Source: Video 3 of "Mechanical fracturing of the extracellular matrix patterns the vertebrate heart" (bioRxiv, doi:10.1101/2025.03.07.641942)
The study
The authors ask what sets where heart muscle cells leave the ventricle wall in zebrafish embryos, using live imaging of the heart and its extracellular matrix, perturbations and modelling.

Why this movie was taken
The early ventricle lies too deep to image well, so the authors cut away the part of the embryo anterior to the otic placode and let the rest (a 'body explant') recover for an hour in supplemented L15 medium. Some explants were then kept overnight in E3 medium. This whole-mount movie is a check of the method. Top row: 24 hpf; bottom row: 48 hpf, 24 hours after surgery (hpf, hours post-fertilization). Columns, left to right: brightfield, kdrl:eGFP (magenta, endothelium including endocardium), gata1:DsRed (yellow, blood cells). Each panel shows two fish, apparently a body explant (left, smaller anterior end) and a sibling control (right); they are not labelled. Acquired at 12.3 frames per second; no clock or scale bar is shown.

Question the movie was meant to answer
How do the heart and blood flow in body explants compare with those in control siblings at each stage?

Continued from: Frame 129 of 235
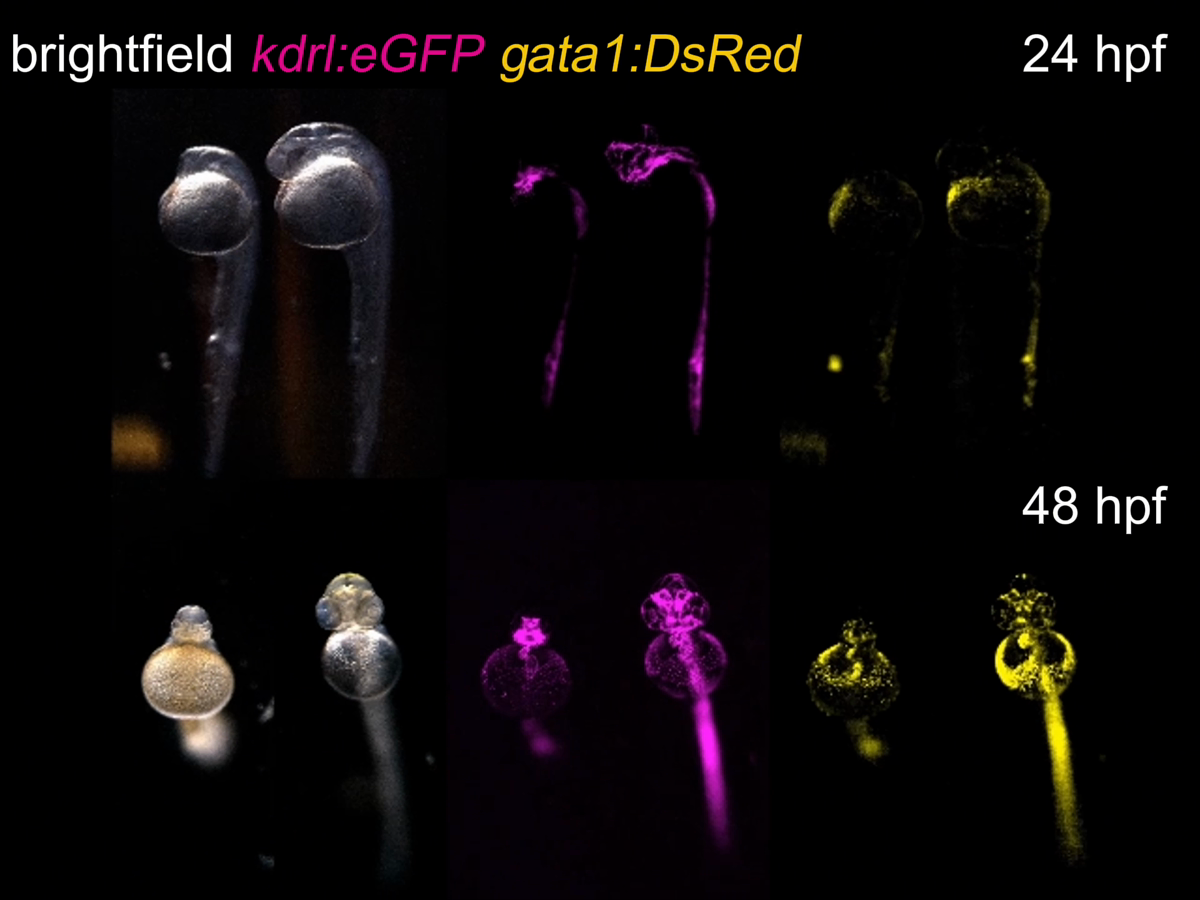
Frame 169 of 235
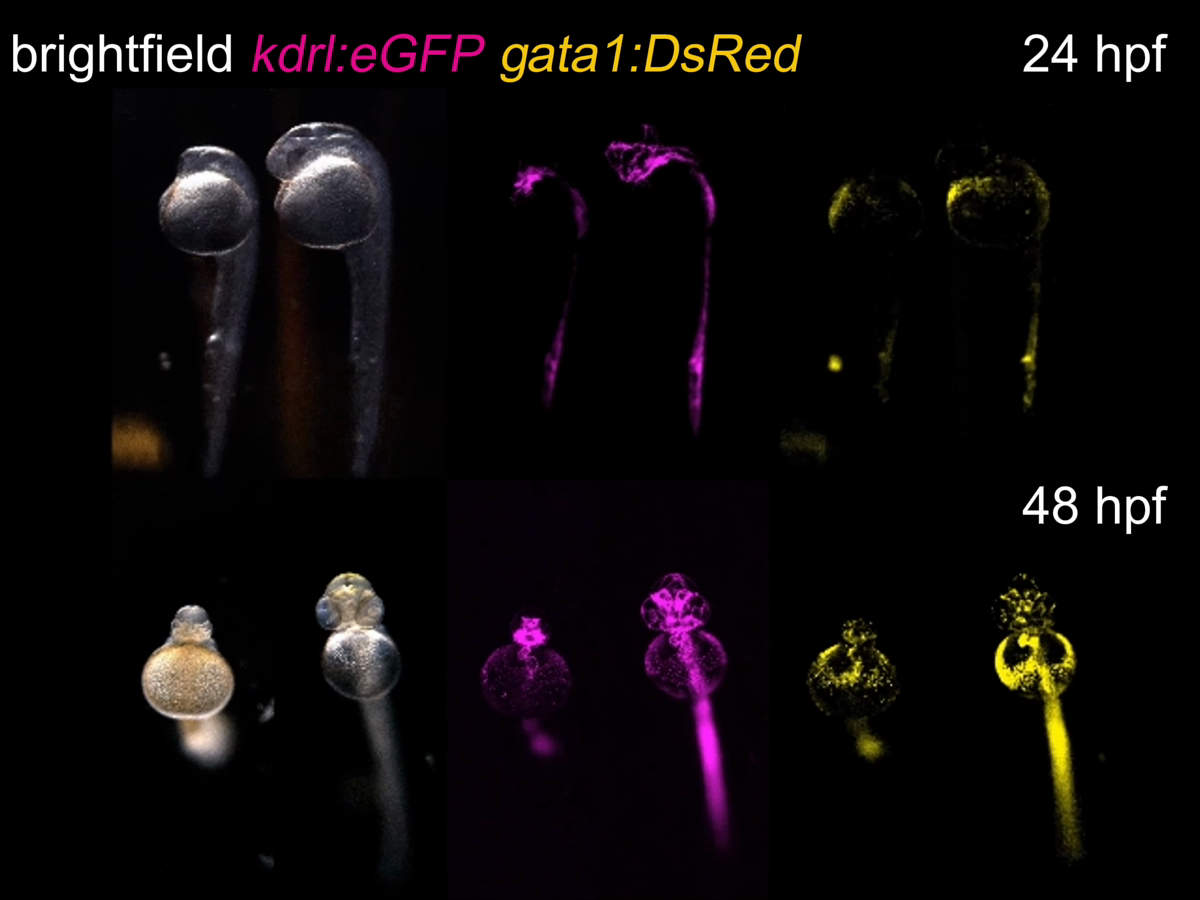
The explant's heart at 48 hpf is still beating with a stable blood supply about 1.6 s later, so its pacemaker, muscle and filling hold up over the roughly 7 s recorded so far. In the control, gata1 cells sit in a head-side pool, stretch into a column toward the yolk, and regroup, all within about 0.4 s. Only about five images cover each beat, too few to time filling against squeezing.

The explant's blood alternates between a yolk-side column and a shorter head-side cluster about every 0.53 s, three beats to the control's four. Cells keep streaming along its yolk arc toward the midline and into the heart. Its heart and yolk veins carry no more cells than before, so its blood supply remains sparser but has not worsened. Since blood keeps arriving by the veins, the heart is not merely sloshing a trapped volume back and forth.

The 24 hpf hearts also continue, the explant's slightly faster than the control's. Gata1 cells still move headward along both tails, more faintly in the explant, where fewer cells can be followed.

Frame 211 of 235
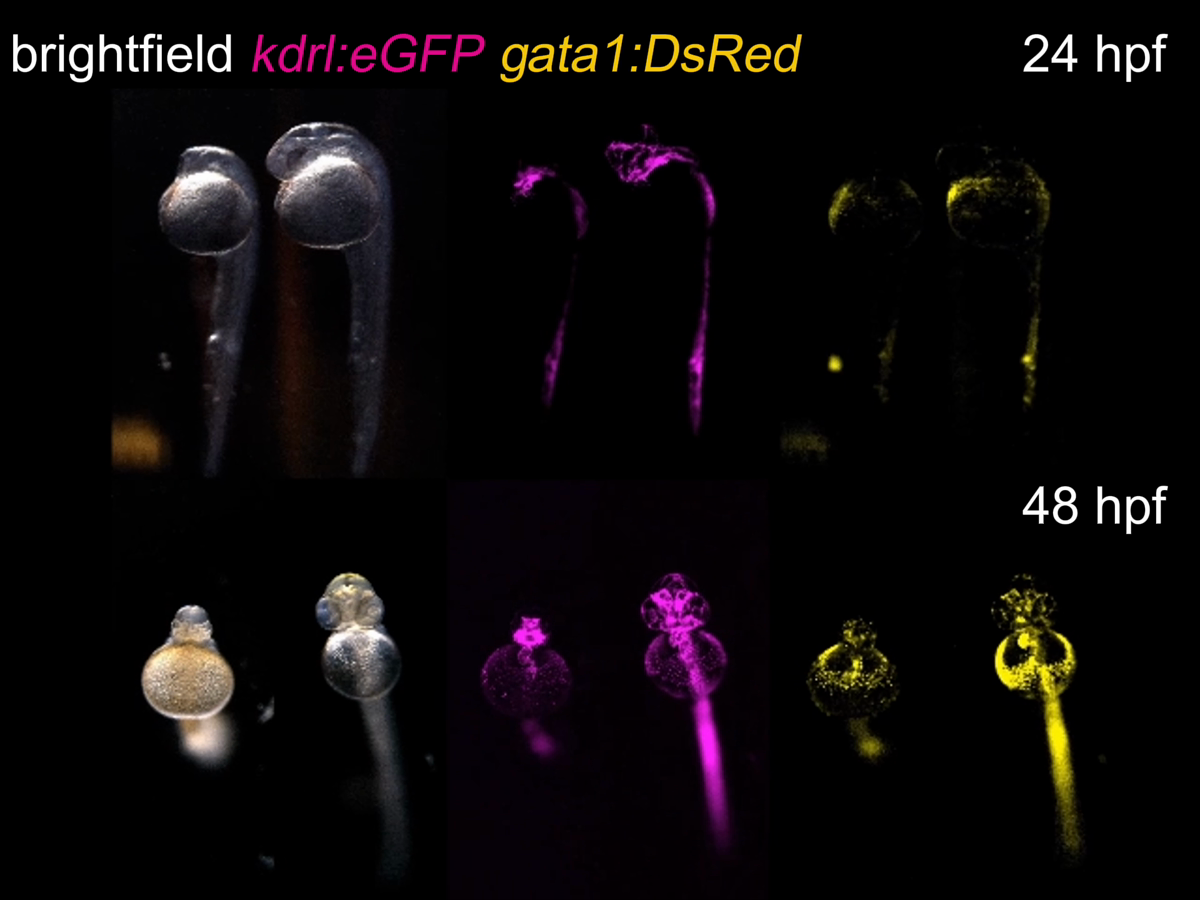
Both 48 hpf hearts keep working about 1.7 s on, with no sign that either is running down or congesting. In the explant, gata1 cells alternate between a compact group near the head remnant and a narrow column onto the yolk, about three times, ending as a column. The control's blood makes the same journey about four times, ending in its head-side pool. One visit to each place per beat is what an atrium and ventricle filling in turn would give. Cells still run along the front of the explant's yolk toward its heart, a maintained but smaller venous supply.

At 24 hpf both hearts beat on, and blood keeps creeping headward along the tails. The gata1 signal over the front of the explant's yolk, close to the inflow, falls by about a fifth and then mostly recovers, while its tail hardly changes. The control's falls only slightly. Fewer cells passing the inflow for a moment could explain this, but a shared change in illumination probably contributes, so it should not be read as failing circulation.

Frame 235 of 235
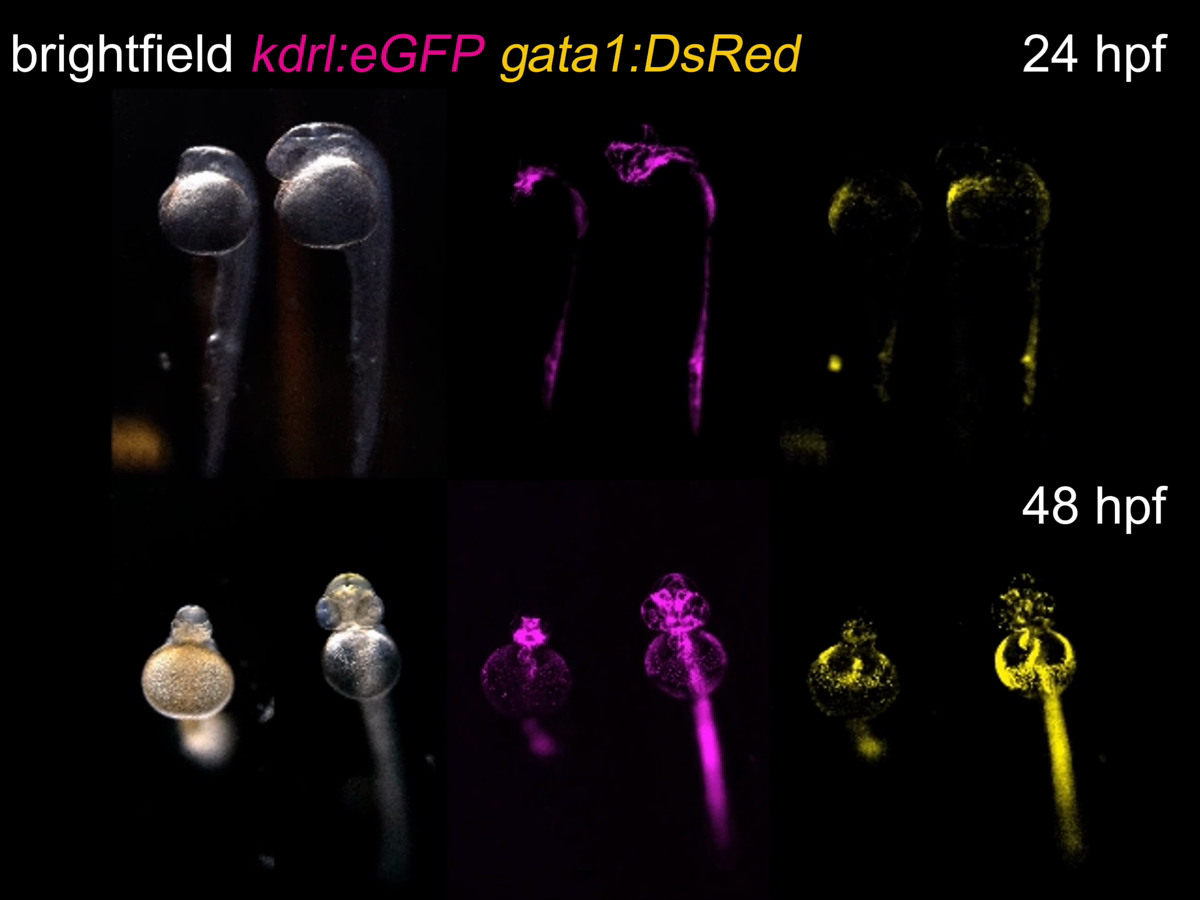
Both 48 hpf hearts are still cycling blood at the end, after about 9.4 s, so the explant's pacemaker and muscle sustain beating a day after surgery. In the control, gata1 cells form a column, gather into a rounded pool near the head, then stretch back into a column, about twice in this last second. The explant's column bends into a hook and draws up into a head-side pool, cells collect behind it at the yolk margin, and a column re-forms. That order fits the atrium filling from the veins and then passing blood to the ventricle.

The explant makes nearly two beats here and the control a little over two, consistent with about 1.9 and 2.4 per second. The explant's heart is therefore slower than its sibling's, but close to rates reported for this age.

The explant thus resembles its sibling in beating, filling and venous return, but carries sparser blood in its yolk veins; its stroke volume and trunk flow at this stage remain unmeasured. At 24 hpf both hearts are still beating and cells move headward in the control's trunk and tail; in the explant's tail the movement is too faint to call in this short stretch.

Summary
The embryonic heart is a muscular tube around endocardium that takes in venous blood from the yolk and drives it into the arteries. It does so in both fish at both stages. At 24 hpf the cardiac endocardium deforms regularly at the front of the yolk, about 1.5 times per second in the explant and 1.35 in the control, and gata1 cells creep headward along both tails, probably returning in the axial veins. At 48 hpf blood alternates between a yolk-side column, probably the atrium, and a head-side pool, probably the ventricle, filling in opposite phase, about 1.9 times per second in the explant and 2.4 in the control. Cells run along the yolk arcs to the midline and up into the heart in both fish, more sparsely in the explant. Each acquired image is shown for two frames, so the movie covers about 9.4 s. The explant neither drained nor became congested.

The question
The movie answers most of it. Explants beat and circulate blood at 24 hpf and a day later, as their siblings do. In other work hearts beat about 106 times a minute at 24 hpf and 137 at 48 hpf (PMC13262856), so all four hearts are near normal rates, and both explant and control speed up with age. The clearest difference is the explant's thinner blood supply at 48 hpf, probably from blood lost at surgery and missing head vessels. Its slower beat at that stage is measured but cannot be assigned to surgery. Stroke volume was not measured, and flow in the 48 hpf trunk and tail is not resolved. One fish per condition, with identities inferred, limits any general conclusion. The 48 hpf pair seems to be joined from separate images, so brightness and size comparisons between them are approximate.

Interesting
The explant beats slightly faster than its sibling at 24 hpf but about a fifth slower at 48 hpf. I am confident of the rates and unsure of the cause: slower development, reduced filling, temperature or ordinary variation between fish. Timing many explants and siblings together at controlled temperature would separate these. The standstill near frames 98 to 107 is a held image in both 48 hpf fish, not a missed beat.

At 48 hpf, cells show clearer net movement toward the midline on one side of the yolk than on the other, in the explant and in the control alike. This could be normal left-right asymmetry of the cardinal veins or the tilt of the fish. Because both share it, surgery is an unlikely cause; imaging each side in turn would tell.

The explant's yolk looks wider than the control's at 48 hpf, but slightly narrower at 24 hpf. Slower yolk use or development is possible, as is altered yolk shape. Confidence is low, because orientation differs, magnification may differ, and the fish may not be the same individuals. Yolk volume and staging landmarks could be followed in individual explants and siblings.

